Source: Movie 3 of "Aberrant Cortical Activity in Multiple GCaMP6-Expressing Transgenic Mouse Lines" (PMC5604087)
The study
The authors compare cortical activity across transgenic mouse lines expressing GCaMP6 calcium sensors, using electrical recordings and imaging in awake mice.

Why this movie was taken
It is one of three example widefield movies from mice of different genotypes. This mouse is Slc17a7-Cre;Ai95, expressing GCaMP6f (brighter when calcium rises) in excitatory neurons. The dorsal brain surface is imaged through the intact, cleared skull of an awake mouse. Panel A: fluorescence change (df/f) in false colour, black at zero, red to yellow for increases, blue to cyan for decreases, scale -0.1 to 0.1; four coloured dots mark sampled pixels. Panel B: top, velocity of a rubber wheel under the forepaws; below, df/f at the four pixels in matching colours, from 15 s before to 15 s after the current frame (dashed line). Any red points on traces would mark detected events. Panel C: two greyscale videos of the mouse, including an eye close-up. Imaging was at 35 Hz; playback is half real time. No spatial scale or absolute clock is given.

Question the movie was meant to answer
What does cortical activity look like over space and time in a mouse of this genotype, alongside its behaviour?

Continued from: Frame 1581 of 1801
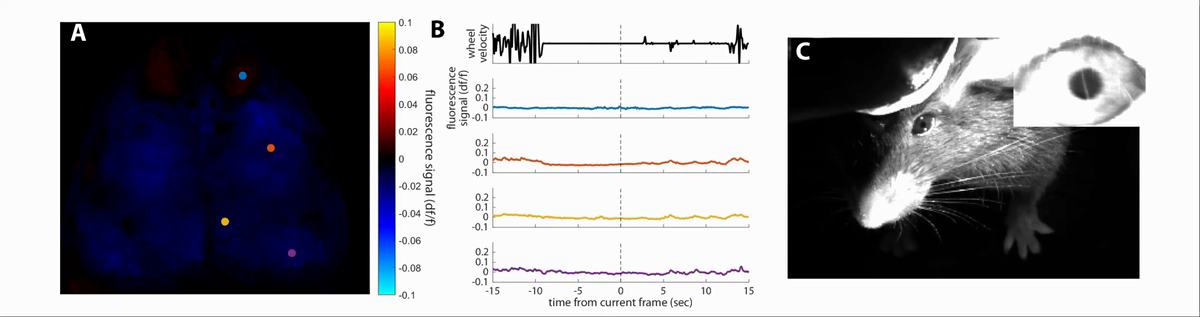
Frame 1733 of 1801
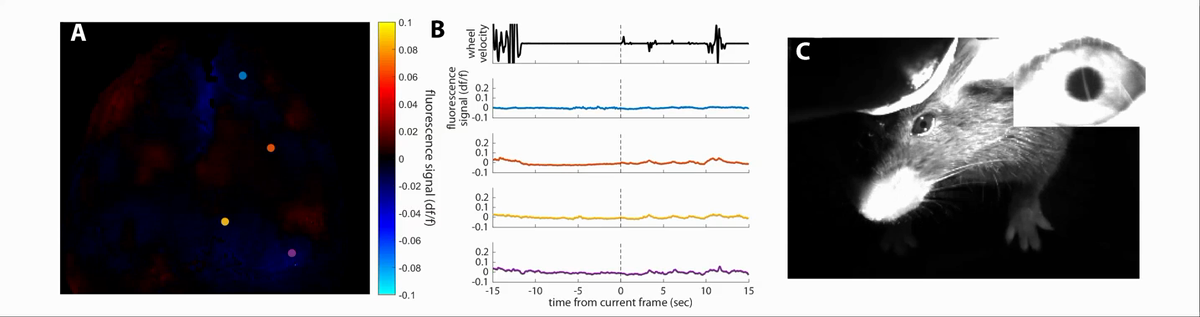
The excitatory network holds its quiet state for about 2.1 s, then sensorimotor cortex reactivates within the last 0.4 s or so (from the trace shift), just before the next wheel twitch. The gradual recovery becomes uneven: sensorimotor cortex around the sampled site creeps up toward -1% df/f, while the unsampled side stays near -1.5 to -2% and its posterolateral cortex repeatedly sinks lowest. Patches of both hemispheres then climb quickly to just above baseline, about 1% at most, medially and laterally. A rise this quick suggests renewed firing and calcium entry rather than slow blood-volume recovery.

The wheel is only starting to move at the end and the visible paw is still planted, but the snout and whiskers have been moving for about half a second. Facial movement or whisking, with its motor and sensory signals, may therefore contribute, alongside forelimb preparation or arousal. The pupil has widened by about 15% from its minimum, so arousal is returning. Most posterior cortex, including the sampled visual site, remains low, apart from a small posterolateral patch on the sampled side, so the reactivation is regional. The frontal midline also stays low, probably reflecting vessels. No events are marked.

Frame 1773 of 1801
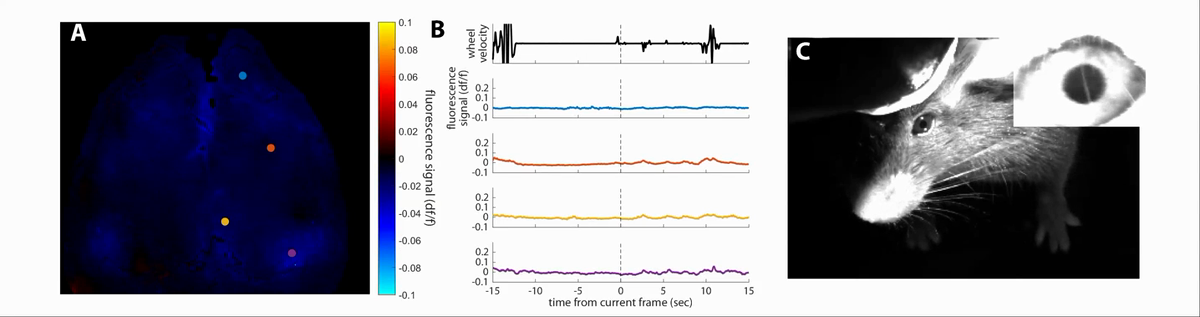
The excitatory network lets its brief sensorimotor reactivation lapse and drops into a cortex-wide low state within about 0.7 s (from the trace shift). The medial and lateral patches peak at once and fade over the first 0.4 s or so, as the small wheel twitch occurs. The activity had begun before the wheel moved, which fits preparation, facial movement or arousal better than paw feedback. No renewed sensorimotor focus appears even as the visible paw is repositioned and the snout and whiskers keep moving, so small movements do not reliably drive a visible response.

A posterolateral focus in the unsampled hemisphere briefly outlasts these patches, then disappears. Nearly all cortex then sinks to about -1% df/f, and to about -2% or lower in probable visual cortex on both sides, most deeply in the sampled hemisphere. Like the dips after earlier twitches, this probably combines reduced firing and calcium clearance, with some blood-volume absorption possible. The pupil meanwhile widens by another seventh, so arousal is rising as the cortical signal falls; the dip is not a return to drowsy quiet. No events are marked. The somatosensory trace rises again with twitches about 3 s ahead.

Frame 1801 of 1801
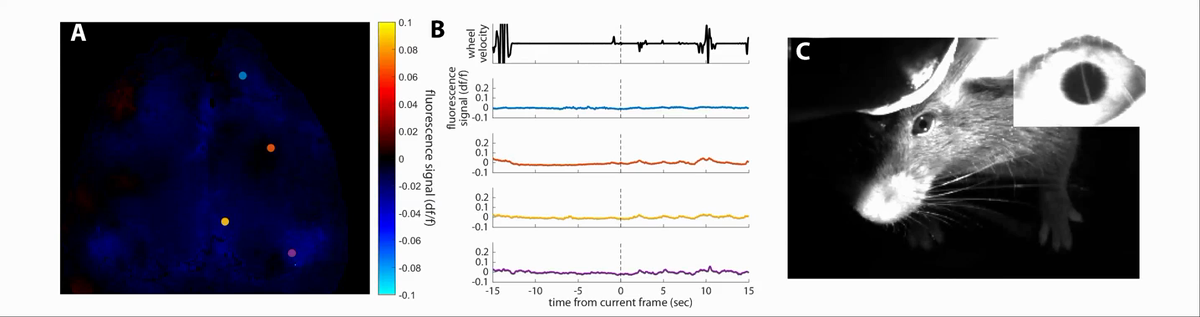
The excitatory network begins to leave its cortex-wide low state, region by region, over about 0.5 s (from the trace shift). Nearly all cortex stays at about -1% df/f for the first quarter second, with probable visual cortex lower. Frontolateral cortex and a patch farther back along the lateral edge of the unsampled hemisphere then rise just above baseline, to under 1%, while cortex around the sampled somatosensory site returns to baseline. The wheel is almost still and the visible paw stays planted, but the snout shifts and the whiskers spread, so orofacial or whisker motor and sensory activity is a plausible source; a spontaneous rise is possible. The pupil keeps widening, by about a tenth, so arousal is still increasing, yet probable visual cortex stays at about -2% on both sides. Arousal is therefore not lifting all areas together.

The movie ends with no event marked. The activity stayed graded, regional and usually within a few percent, often linked to movement of the paws or face but sometimes independent of it. That fits ordinary cortical dynamics in this one mouse, though it cannot exclude rare epileptiform events outside the recording.

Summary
Excitatory cortical neurons spike, calcium enters, and GCaMP6f brightens; each pixel pools many neurons and some blood-volume change. Times come from the trace shift.

From 0 to 9 s, the cortex alternated between regional rises and dips of 1-3%, sometimes with wheel twitches, sometimes with only small facial movements. From about 8.8 s a broad rise preceded the first movements of the paws by nearly a second. From about 11 to 17 s of vigorous wheel movement, sensorimotor cortex in both hemispheres pulsed at roughly 3-5% df/f, with one brief focus at 7%, while frontal cortex changed by only 1-2%. The pupil about doubled in diameter during the bout, peaked as the wheel stopped, and lost most of that within 3 s. Motor output, paw and facial feedback and raised arousal probably combine; in other work, sustained dilation during walking tracks cholinergic activity (PMC5105162).

After the bout, sensorimotor cortex sank to about -2% and stayed low until a brief reactivation near 29 s, with the pupil widening again. The two sensorimotor areas moved almost together (correlation 0.97 over the movie), the two visual areas less so (0.63). At 30 s, lateral patches were rising again.

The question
The movie answers partly. In this mouse, cortical activity is graded, regional and usually within a few percent df/f. It fluctuates patchily at rest (frame 1), rises before or at movement onset (frames 581-617), is strongest in sensorimotor cortex during vigorous movement (frames 689-989, clearly in 909), and is depressed afterwards (frames 1125-1353). Behaviour is linked to this but does not fully predict it: some rises lack wheel movement, and small movements can lack a response. No events are marked across roughly 60 s of traces, unlike the companion movies of Emx1-Cre;Camk2a-tTA;Ai93 mice, where sharp peaks of 0.1 df/f or more recur every few seconds. One mouse, one vigorous bout and uncorrected blood signal prevent a general statement about the genotype or exclusion of rare epileptiform events. In other mice, GFP that cannot sense calcium still brightens by about 1% at locomotion onset (PMC12119086), so the smallest rises are the least secure.

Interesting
1. Sensorimotor balance shifts between hemispheres during the bout, including a compact lateral burst on one side (frames 749-909). It could reflect alternating use of opposite paws. Moderately sure of the asymmetry, unsure of the cause. Track each paw and the whiskers from both sides, then block input from one paw.

2. Sensorimotor cortex stays below baseline for over 10 s after the bout, longer than GCaMP6f decay allows and longer than the pupil takes to shrink. Lower firing or delayed blood absorption could cause it; the baseline calculation could exaggerate it. Sure of the dip, unsure of the source. Add haemodynamic correction, a calcium-insensitive fluorophore control and electrical recording.

3. Broad activity preceded the first wheel movement (frames 529-581), beginning slightly before visible facial movement and pupil dilation. A weaker rise preceded a late twitch (frame 1733), after facial movement had begun, and little preceded the vigorous phase, when the pupil was already widening. It could be preparation, arousal or facial movement. Low confidence. Align many movement onsets with face, pupil and muscle recordings, then silence frontal motor cortex.

